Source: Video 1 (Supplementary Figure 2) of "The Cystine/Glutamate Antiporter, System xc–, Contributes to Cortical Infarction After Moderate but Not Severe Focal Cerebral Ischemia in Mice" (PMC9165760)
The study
The authors compare ischemic brain damage in male mice lacking the cystine/glutamate antiporter system xc– (Slc7a11 sut/sut) and wild-type littermates, using two stroke models. In one, photothrombosis, Rose bengal is injected retro-orbitally and green light is shone for 2 min through a 1.5 mm hole onto the exposed, intact skull over the right middle cerebral artery territory.

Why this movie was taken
To monitor microvascular blood flow in an anaesthetised mouse (genotype not stated). Methods describe about 30 s of baseline and 30 s directly after illumination. Bottom left: perfusion map, scale 0 to 350 (blue low, red high). Bottom middle: greyscale view of the same field. Bottom right: colour view of the head. Ellipse 1 marks the measured region; top: a trace against time. The clock runs 0 to 1 min 10 s; a trace label marks a pause of 00:09:06 near 17 s, apparently not counted by the clock. No spatial scale.

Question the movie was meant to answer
Does blood flow in the marked region differ between the recordings before and after the pause, and if so where and by how much?

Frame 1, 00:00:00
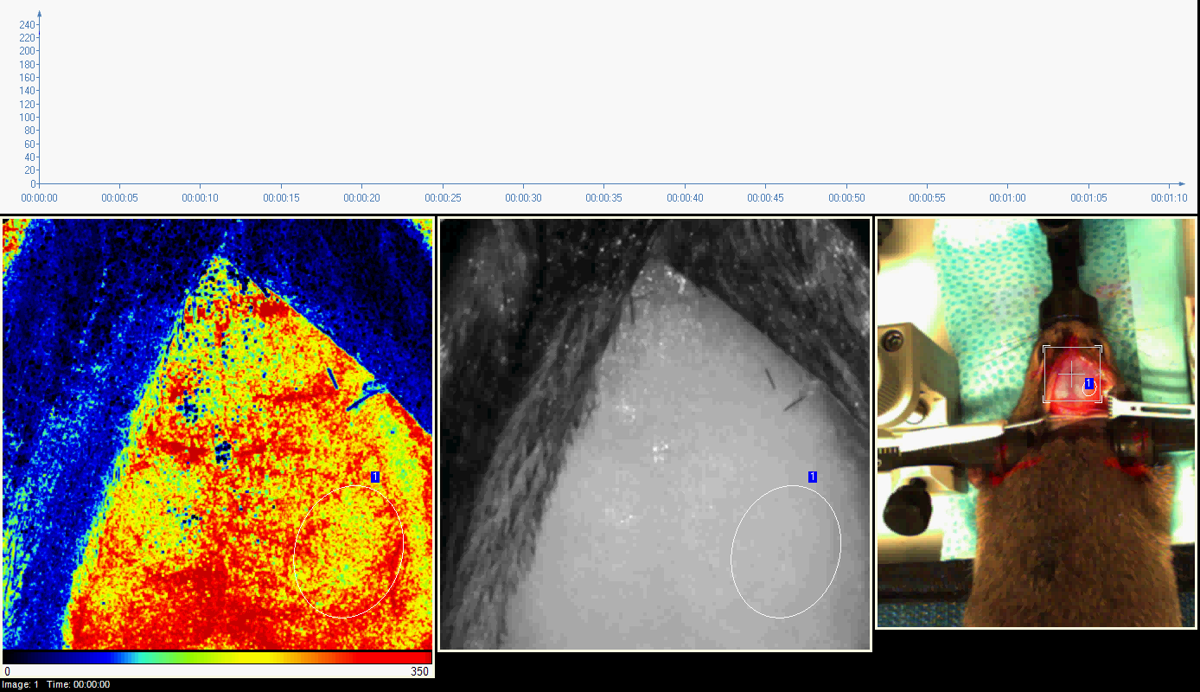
The living system here is the cerebral microcirculation of an anaesthetised mouse, viewed through intact skull between retracted scalp edges. Pial arteries feed cortical capillaries, and veins drain toward the midline sagittal sinus; neurons store little energy, so they depend on this supply minute by minute. Moving red cells blur the laser speckle, so the map reports relative perfusion, not absolute flow.

The cortex is well perfused on both sides, mostly in the middle to upper part of the scale. The strongest flow follows the midline, with branches running sideways and a broad area toward the back, probably the sagittal sinus and large tributaries. Ellipse 1, over the right hemisphere, has intermediate to high flow, much like the matching area on the left, so no ischemic core is evident. The dark specks near the midline and front coincide with glare and need not mean stopped flow. The scalp margins read low.

In photothrombosis generally, illuminated Rose bengal generates singlet oxygen, which injures endothelium and triggers platelet-rich clots. The experiment probes whether that blocks flow in the ellipse. By the study's protocol this opening stretch is probably the pre-illumination baseline, which the evenly perfused cortex fits but cannot prove. With genotype unstated, the movie cannot show what system xc–, a cystine importer and glutamate exporter, contributes.

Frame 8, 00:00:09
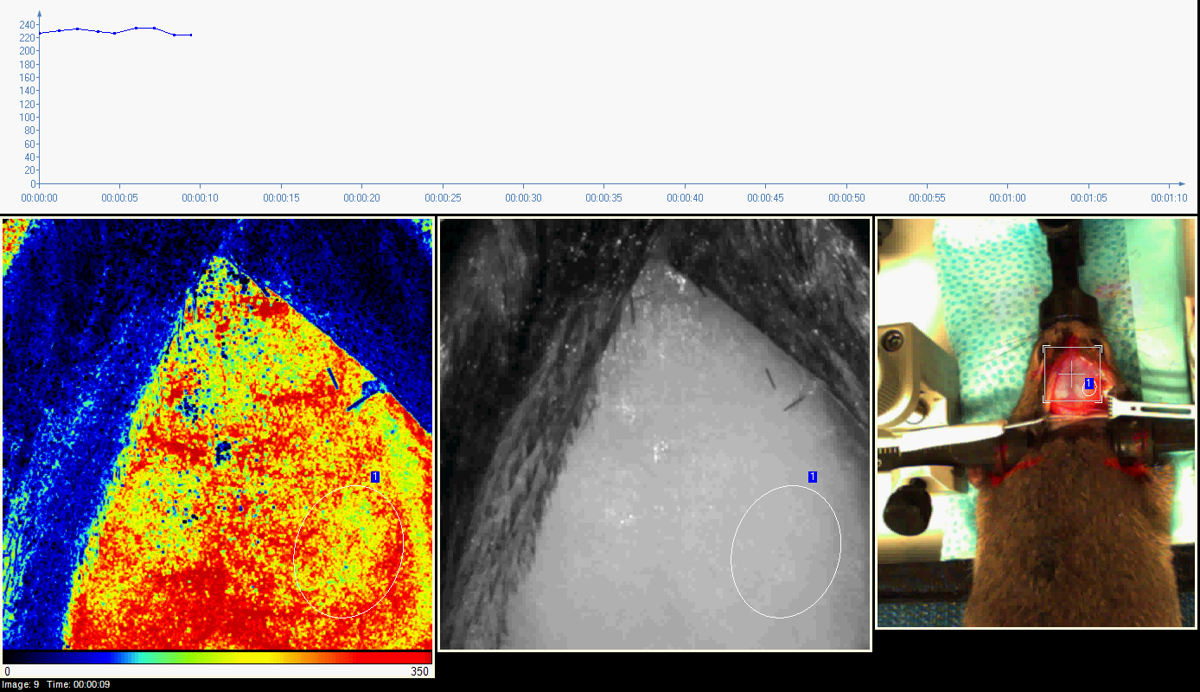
Cortical blood flow in the ellipse is holding steady. Its first readings stay at about 224 to 235 on the relative scale, drifting up and down by only a few percent with no trend, and the same vessel and tissue pattern persists across both hemispheres. Arterial pressure and arteriolar tone are therefore probably stable under anaesthesia, with no sign of clots progressively closing vessels.

The small swings could come from breathing, slow vasomotion (rhythmic changes in arteriolar diameter, near 0.1 Hz in other work) or speckle noise. At roughly one reading per second, mouse heartbeat and breathing are too fast to resolve, and nine seconds is too short to establish a slow rhythm.

These values set the reference: a thrombotic loss of flow would have to exceed this few-percent wander.

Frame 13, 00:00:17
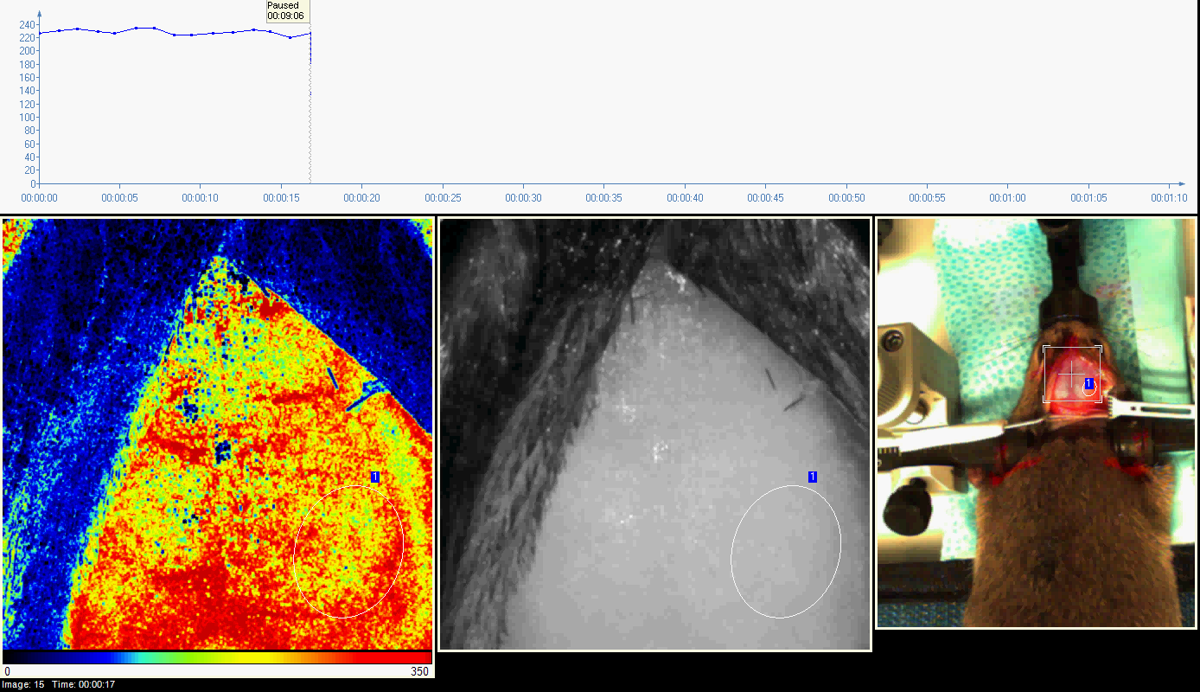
Perfusion in the ellipse stays at its resting level up to the pause: readings rise to about 231, dip to about 220 and return to about 226, while the ellipse and the matching left cortex keep their intermediate to high flow. The baseline therefore averages near 228 and spans about 220 to 235, with irregular swings and no trend. Arterial inflow and capillary resistance probably remain balanced, with no progressive occlusion before the pause.

The trace has begun a downward stroke at the pause marker, yet the map still shows well-perfused cortex. That stroke is not evidence of clotting within this second; it probably starts the join to a lower first reading after the break. The gap, apparently 9 min 6 s, is long enough for dye injection, circulation and the 2 min illumination, but none of these is shown. Any endothelial injury and platelet plugging would have developed unseen, so the movie can compare before and after but cannot time the occlusion.

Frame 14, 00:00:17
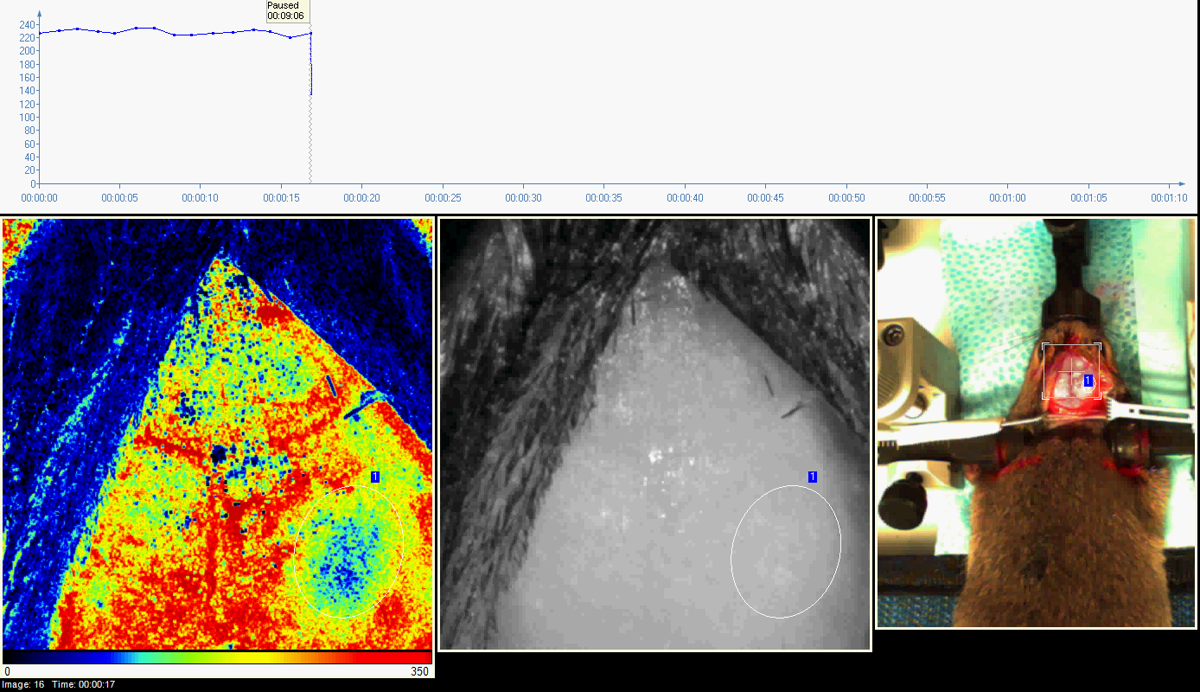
Blood flow in the ellipse has fallen sharply across the unrecorded pause: the first reading afterwards is about 135, roughly 40% below the baseline of 228 and far outside its few-percent wander. This confirms that the downward stroke joined two recordings; it does not show how fast flow fell.

The deficit is focal. A rounded core inside the ellipse drops to roughly 70 to 120, grading outward into better-perfused cortex, while the midline vessels and much of the left hemisphere stay high. The ellipse average includes this rim, so it understates the loss in the core.

The pattern fits photothrombosis, with platelet-rich clots probably blocking microvessels under the light spot, although constriction could contribute and clots are not visible. Residual signal need not mean nutritive capillary flow. Patches outside the ellipse, on both sides, also read somewhat lower, perhaps from a mild systemic change or altered skull optics, but far less than the core.

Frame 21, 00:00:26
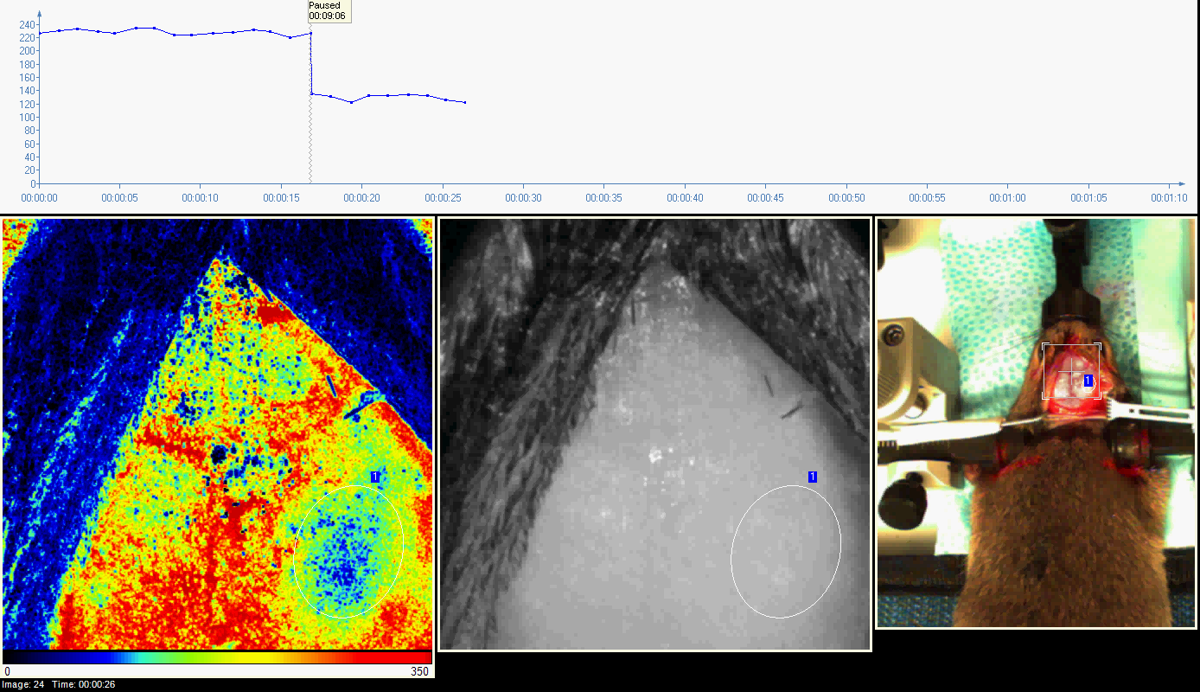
Hypoperfusion is starting to spread out of the ellipse into cortex that was well supplied just after the pause, while the core shows no reperfusion. Ellipse readings run between about 122 and 135 and average near 130, some 43% below baseline. The lowest-flow core keeps its place at about 100 to 110, as expected if its microvessels are persistently obstructed.

The two dips to about 122 look different in origin. The first, at 19 s, is shared by both hemispheres for a single reading, so a pressure change, breathing, movement or speckle noise is likely. The second belongs mainly to the rim. From about 23 s, tissue at the ellipse's edge and just in front of it fades in sequence from the inside outward; the strip in front drops from about 240 to 205, while the posterior left cortex slips only slightly and the midline vessels stay strong.

This could be an early vasoconstriction ring around the injury, as spreading depolarization can cause in tissue at risk, or a local fall in collateral pressure. A depolarization should keep moving outward at a steady speed, so the next seconds are the test.

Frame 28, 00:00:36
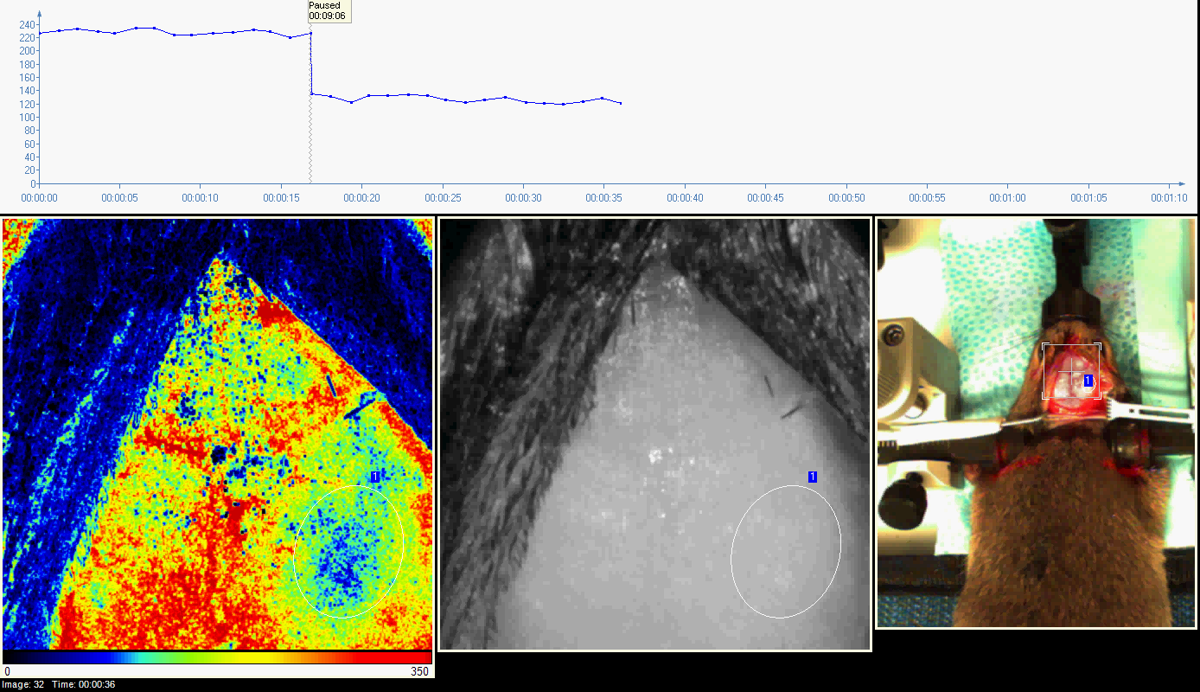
A band of falling perfusion is now travelling away from the lesion through the right hemisphere. Its leading edge has moved from the front of the ellipse to more than a third of an ellipse length beyond it, and the cortex it has crossed has dropped from about 240 to 160 to 170. The loss also extends toward the midline and behind the ellipse as a partial ring. Cortex further forward remains well supplied, and the left hemisphere does not take part.

The ellipse sags as the ring leaves it: readings rise to about 130, fall to about 120, recover to about 129 and return to about 121, averaging near 124, or about 46% below baseline. The sag lies in the rim, while the core stays near 105, so it does not show the core's clots worsening.

Outward movement in several directions, confined to one hemisphere, fits a spreading depolarization leaving the ischemic edge, with arterioles constricting as neurons and glia lose their ion gradients. In photothrombosis in rats, such onset waves start at the thrombotic core and invade neighbouring cortex, first about 5.6 min after dye injection (PMC7812510). No electrical signal is recorded here, so this cause is inferred; a fall in systemic pressure should have dimmed both sides.

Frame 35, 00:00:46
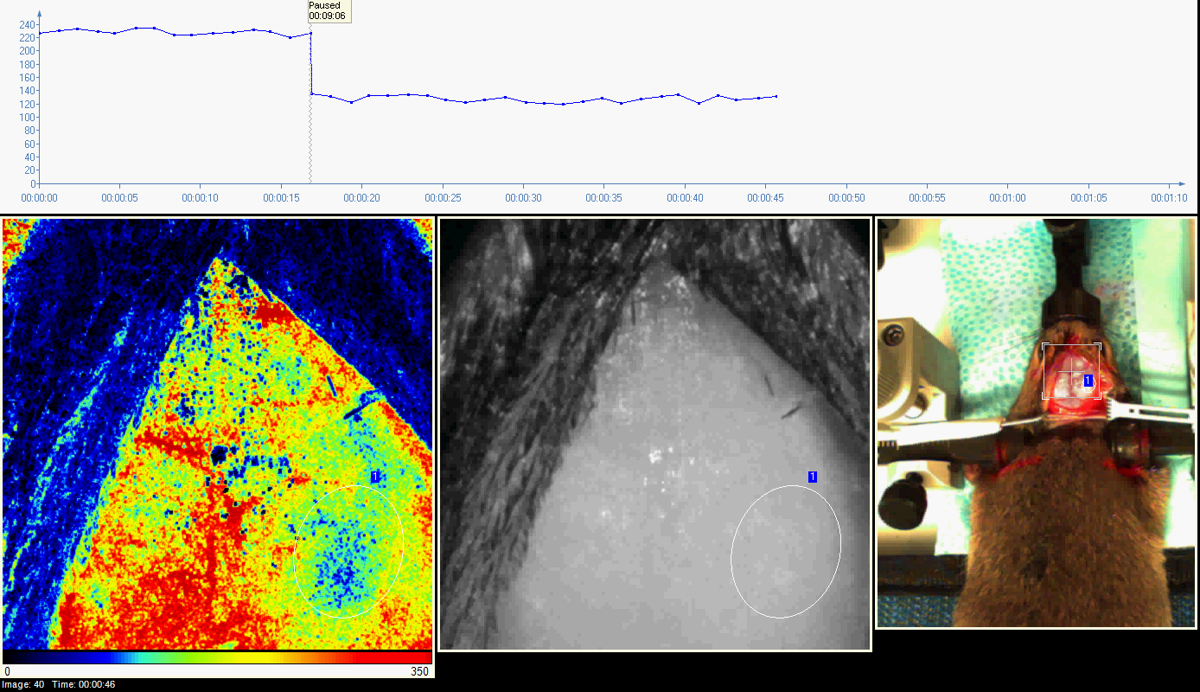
The wave of hypoperfusion keeps advancing toward the front of the right hemisphere while the ellipse behind it edges back up. The leading edge now lies about 0.6 of an ellipse length beyond the ellipse. Midway between lesion and front, perfusion falls from about 220 to 185 on the map scale, and the strong transverse band further forward begins to fade. The left hemisphere shows no matching loss.

Ellipse readings climb from about 121 to 134, dip to 121 for a single reading, then settle between 126 and 132, averaging near 129, or about 43% below baseline. The brief dip is shared across both hemispheres, so a breath-related pressure change, movement or speckle noise is likelier than a clot forming and clearing. The upturn comes mainly from the rim, which regains a little flow after the wave has passed; the core stays near 110, as expected if its vessels remain blocked.

The near-constant pace across tissue fed by different branches favours a spreading depolarization with constriction over clot growth, which would be expected to follow particular vessels. The cortex behind the front stays dim, so the flow loss outlasts the passage of the edge.

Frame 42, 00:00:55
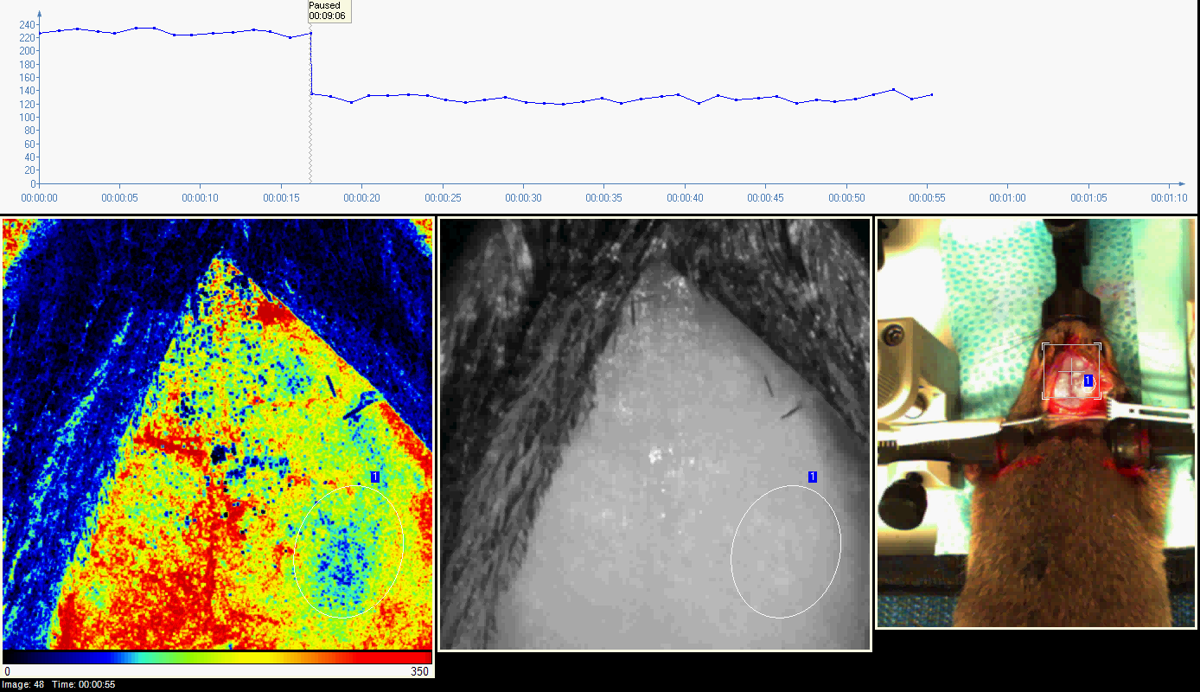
Tissue inside the ellipse gains a little flow while the cortex toward the front of the right hemisphere is still losing it. The wave's leading edge is about 0.8 of an ellipse length beyond the ellipse. The strong transverse band falls from about 205 to 180 on the map scale and no longer stands out, and the cortex already crossed stays near 160 to 180.

Ellipse readings dip to about 121, climb over some five seconds to about 141, the highest since the pause, then drop to 127 and end near 133. The average is still about 129, some 43% below baseline. The posterior left cortex brightens at the same peak, by several percent, so part of it is probably a pressure or movement effect seen by the whole field. The rim gains more, from about 150 to 170, consistent with arterioles there relaxing after the wave has passed or with better collateral supply. The low-flow core stays in place, so its microvessels probably remain obstructed.

The rim's gain is therefore not a sign that the injury has stopped influencing its surroundings: tens of seconds after the first fading, flow loss is still reaching new cortex.

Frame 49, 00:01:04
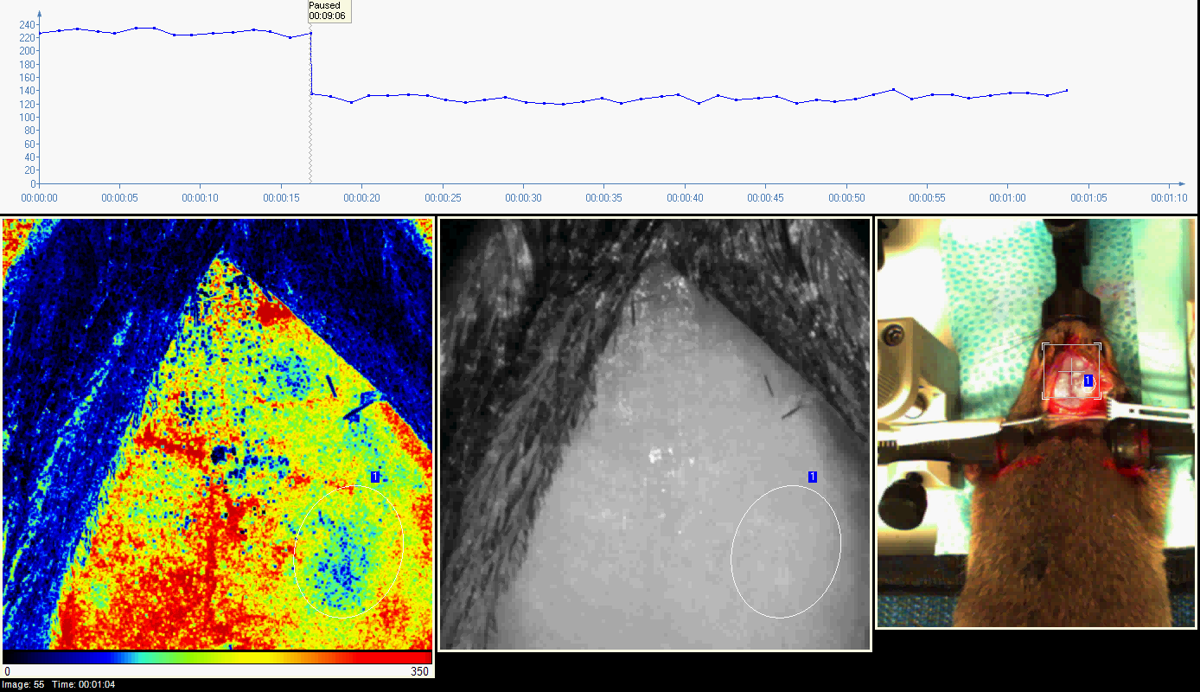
The wave of hypoperfusion reaches the front of the right hemisphere, while perfusion in the ellipse creeps upward but remains far below baseline. The leading edge is now about 0.9 of an ellipse length beyond the ellipse. The frontal low-flow patch nearest the midline deepens from about 150 to 130 on the map scale. A second patch, just in front and to the side of the ellipse, was crossed earlier and holds near 140. Both are separated from the core by less depleted tissue, so they look like places where the travelling loss is deepest, perhaps because their resting supply was weaker or the skull differs there.

Ellipse readings dip to about 128, then climb unevenly to about 140, averaging near 134, or about 41% below baseline. The gain is no larger than the resting wander and is not reperfusion. The midline vessels and posterior left cortex do not rise with it, so local relief in the rim is likelier than a systemic pressure rise. The core stays in place, and its microvessels probably remain obstructed.

Cortex in the wave's wake has not regained its earlier flow, which fits constriction outlasting the front; in mice, the flow response to a needle-prick depolarization was dominated by a decrease lasting several minutes (PMC10454766).

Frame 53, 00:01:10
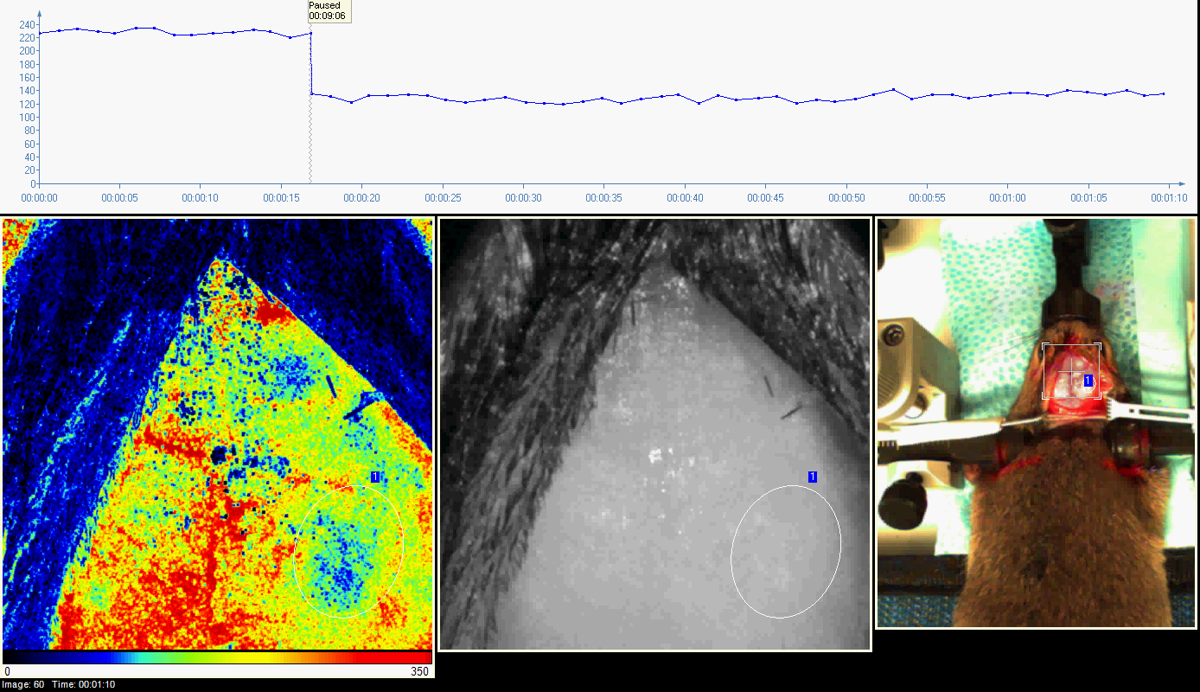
Perfusion in the ellipse levels off without recovering, and the wave continues into the frontal cortex of the right hemisphere. Ellipse readings stay between about 133 and 140, averaging near 136, or about 40% below baseline. The low-flow core stays in place. The frontal patch deepens further, to about 118 on the map scale against 213 before the pause, as the leading edge reaches about 1.1 ellipse lengths beyond the ellipse. The midline vessels and posterior left cortex remain strong, and no crossing of the midline is seen.

Across the 53 s after the pause the ellipse averages about 130 against 228, a loss of roughly 43%. That average hides what happens around it: right-hemisphere cortex below 70% of its baseline grows from about a fifth to about half of the visible area, while the left stays near 1%. The edge moves at a near-constant 1.3 to 1.5 ellipse lengths per minute. If the core is about as wide as the 1.5 mm hole, that is roughly 3 mm/min, within the 2 to 5 mm/min of spreading depolarization (PMC9012276).

The system is therefore probably a fixed photothrombotic core that has launched a depolarization with constriction into surrounding cortex. Depolarization, neuronal death and any role of system xc– are not shown.

